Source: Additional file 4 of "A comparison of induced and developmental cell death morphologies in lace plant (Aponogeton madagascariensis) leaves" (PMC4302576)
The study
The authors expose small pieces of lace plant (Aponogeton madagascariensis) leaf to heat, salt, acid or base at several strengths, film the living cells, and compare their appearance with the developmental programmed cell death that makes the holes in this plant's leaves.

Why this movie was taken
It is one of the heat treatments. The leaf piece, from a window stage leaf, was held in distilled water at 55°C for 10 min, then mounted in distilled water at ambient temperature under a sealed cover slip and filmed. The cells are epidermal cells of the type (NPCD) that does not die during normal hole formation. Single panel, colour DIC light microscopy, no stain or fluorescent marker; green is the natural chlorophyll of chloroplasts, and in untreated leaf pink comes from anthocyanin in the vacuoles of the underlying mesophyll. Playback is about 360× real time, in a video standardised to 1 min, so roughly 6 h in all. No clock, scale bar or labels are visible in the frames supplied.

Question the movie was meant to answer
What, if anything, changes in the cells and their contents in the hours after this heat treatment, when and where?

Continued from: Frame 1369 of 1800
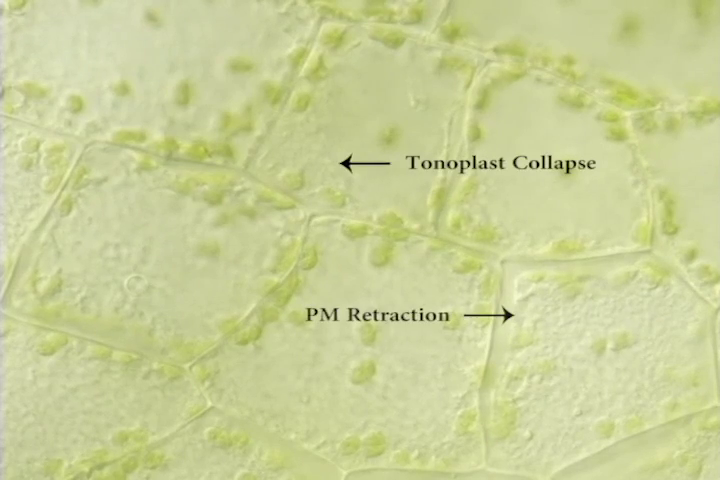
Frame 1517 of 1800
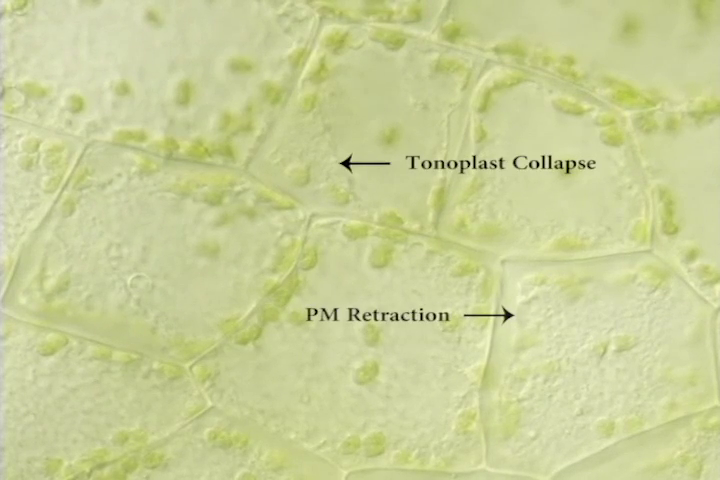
Protoplast retraction is now plain in several cells. Over these roughly 30 minutes, to about 303 minutes of filming, the granular cytoplasm of the upper right cell comes away from its upper and right walls. A chloroplast under its upper wall and the cytoplasmic edge inside its right wall each move inward by about half a chloroplast's width, mostly in the first 25 minutes, while the neighbour's chloroplasts across the right wall stay put. The left cell's protoplast withdraws about as far again from its left wall. In the upper central cell, chloroplasts beside the left wall also creep inward, while the labelled lower right edge advances only a little more. Focus drift broadens some walls, but the central cell's chloroplasts stay on the wall shared with the left cell, so focus cannot explain this one-sided movement. My early picture of purely local detachment therefore needs revising.

The chloroplasts are probably being carried passively by coagulated cytoplasm as it contracts behind leaky membranes; this slow shared shift is not streaming.

At the "tonoplast collapse" arrow, the irregular edge of the granular cytoplasm becomes clearer, fitting a vacuole that has lost its shape. Still, no rupture is visible, so the frames cannot show whether the tonoplast failed before the plasma membrane retracted.

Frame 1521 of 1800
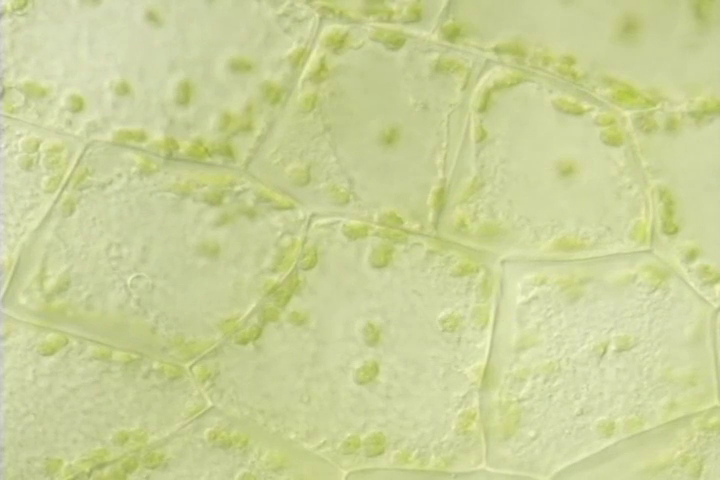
The cells do not visibly change over these roughly 48 seconds; slow retraction like that of the last half hour would barely show in so short a time. In the lower right cell the wrinkled protoplast edge keeps its clear margin, and chloroplasts stay green and fixed, so streaming is still stopped.

The labels have gone, and in the upper central cell the ragged edge of the granular cytoplasm can be followed from the chloroplasts on the left wall down toward the lower wall. The grains keep that edge and do not spread into the smoother interior. An intact tonoplast could hold them back, but coagulated cytoplasm would also keep its shape after the tonoplast failed, so the authors' "collapse" remains plausible but unproven.

A granular, greenish body near the central cell's right wall, and a lone chloroplast over the upper right cell, were hidden by lettering and are not new. The first lies where an ordinary green chloroplast sat before the lettering came up, so it is a chloroplast whose surface or surrounding cytoplasm now looks coarser.

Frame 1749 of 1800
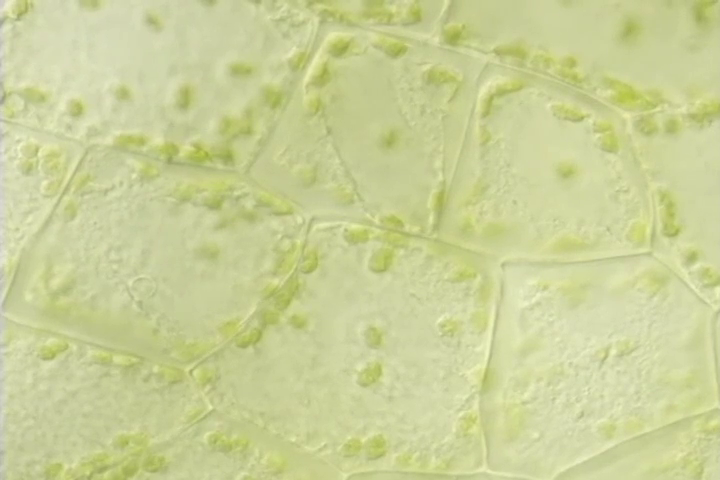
The upper central cell now shows the clearest sign of its vacuole losing shape. Over these roughly 46 minutes, to about 350 minutes of filming, granular cytoplasm in its upper right corner gradually pushes inward as a curved wedge. The chloroplast there is carried more than half its own width inward, several times farther than the small drift of the tissue. The ragged edge on the left resolves into one nearly continuous line down to the lower wall. It may be a tonoplast drawn inward around a shrinking vacuole, or simply the margin of coagulated cytoplasm. It does not break, so "collapse" here looks like slow deformation rather than a burst, though focus drift also sharpens it.

In the upper right cell, chloroplasts near the upper and right walls creep farther inward, supporting continued protoplast retraction. Elsewhere movement is slight, and the lower right margin is too blurred to judge. Chloroplasts remain discrete and green; their slow, shared shifts probably reflect passive contraction behind leaky membranes, not restored streaming.

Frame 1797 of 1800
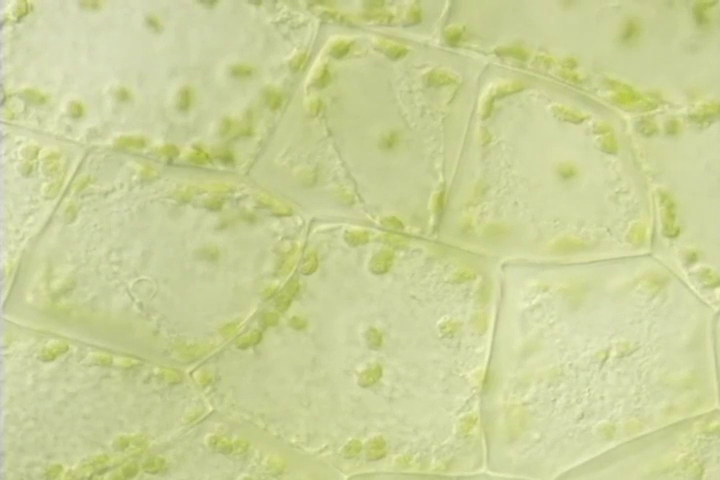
The cells do not visibly change over these last ten minutes or so, to about 359 minutes. In the upper central cell, the granular wedge, its chloroplast and the ragged edge facing the smooth interior all keep their positions. The deformation has therefore either stopped or continues too slowly to show, and nothing bursts. The ring over the left cell also stays put, and its slightly changed outline fits a small focus shift.

Over the whole movie, streaming was absent throughout and chloroplasts stayed green and discrete. Vesicle-like blebs swelled at the left cell's margin mostly in the third hour, and protoplasts retracted only later, mainly in the fourth to sixth hours and unevenly between cells. That order suggests heat disabled the cytoplasm early, and leaky membranes then let blebs swell and the coagulated contents shrink slowly. This looks more like necrosis than an actively driven programme; in tobacco cells heated to similar temperatures, the plasma membrane became leaky and ATP was lost at once, and death needed no energy (PMC8117276). Without viability or protease tests the frames cannot exclude a programme here, nor date the tonoplast's failure.

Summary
Each epidermal cell normally holds a turgid vacuole that presses a thin, streaming, chloroplast-bearing cytoplasm against its wall. After 55°C, streaming was absent from the start of filming to the end, so cytoskeletal transport or its ATP supply had probably failed already. In the authors' untreated and 45°C movies, chloroplasts keep moving and the tissue stays pink; here neither is seen. For about three and a half hours, chloroplasts kept their stations. Within that time, blebs swelled at the left cell's margin: one at its upper corner by about 130 min, and one at its left wall from about 133 to 170 min, although focus drift may exaggerate both.

From about 200 min a thin gap opened beside the lower right protoplast. Between about 223 and 269 min that protoplast and the left cell's withdrew from their walls. From about 270 to 300 min the upper right protoplast retracted and the left cell's withdrew farther; granular cytoplasm in the upper central cell then pushed inward around a narrowing smooth interior until about 350 min. Chloroplasts stayed discrete and green. Probably, heat coagulated the cytoplasm and made the membranes leaky, and the contents then contracted slowly and passively.

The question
The movie answers it largely. Vesicles enlarge at both labelled sites of the left cell (label at 513): the corner boundary is shallow at 184 to 406 and bulging at 640 to 769, and the left-wall outline grows from 664 to 850. Retraction follows: lower right and left cells (frames 1117 to 1345, first hint near 1000; "PM retraction" label at 1369), then upper right, with the left cell continuing (1365 to 1517), and the upper central wedge (1517 to 1749). The central cell's chloroplasts stay on the wall shared with the left cell, so focus drift alone does not explain this. "Tonoplast collapse" is labelled in the upper central cell at 1369; frames 1517 to 1749 show its vacuolar space changing shape, never rupturing. The missing pre-treatment view and viability test leave the time of membrane failure and mode of death unresolved, though slow necrosis fits best.

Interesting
First, streaming had stopped before filming, hours before visible retraction. Over about 36 s, a quarter to a half of the textured spots shift against the tissue in the untreated movie, and none do here. I am confident of the arrest, less so of its cause. In heat-shocked tobacco cells, membrane leakage and ATP loss are immediate (PMC8117276), which would stop streaming. Filming before and during heating, with an actin reporter and ATP measurements, would test it.

Second, neighbouring cells retracted at different times and to different extents, although all were heated together. Membrane leakage, wall attachment or cytoplasmic content may differ between cells. I am fairly sure of the difference, less of exact onsets. Confocal stacks with a plasma membrane marker and a viability dye would date each cell's failure.

Third, the upper central cell ends with a tapering smooth interior inside a continuous granular edge. This could be a shrunken vacuole with its tonoplast still in place, or a space bounded only by clotted cytoplasm. I am unsure which. A tonoplast marker with a vacuolar dye would distinguish them; cycloheximide or protease inhibitors could test whether the shrinkage is active.

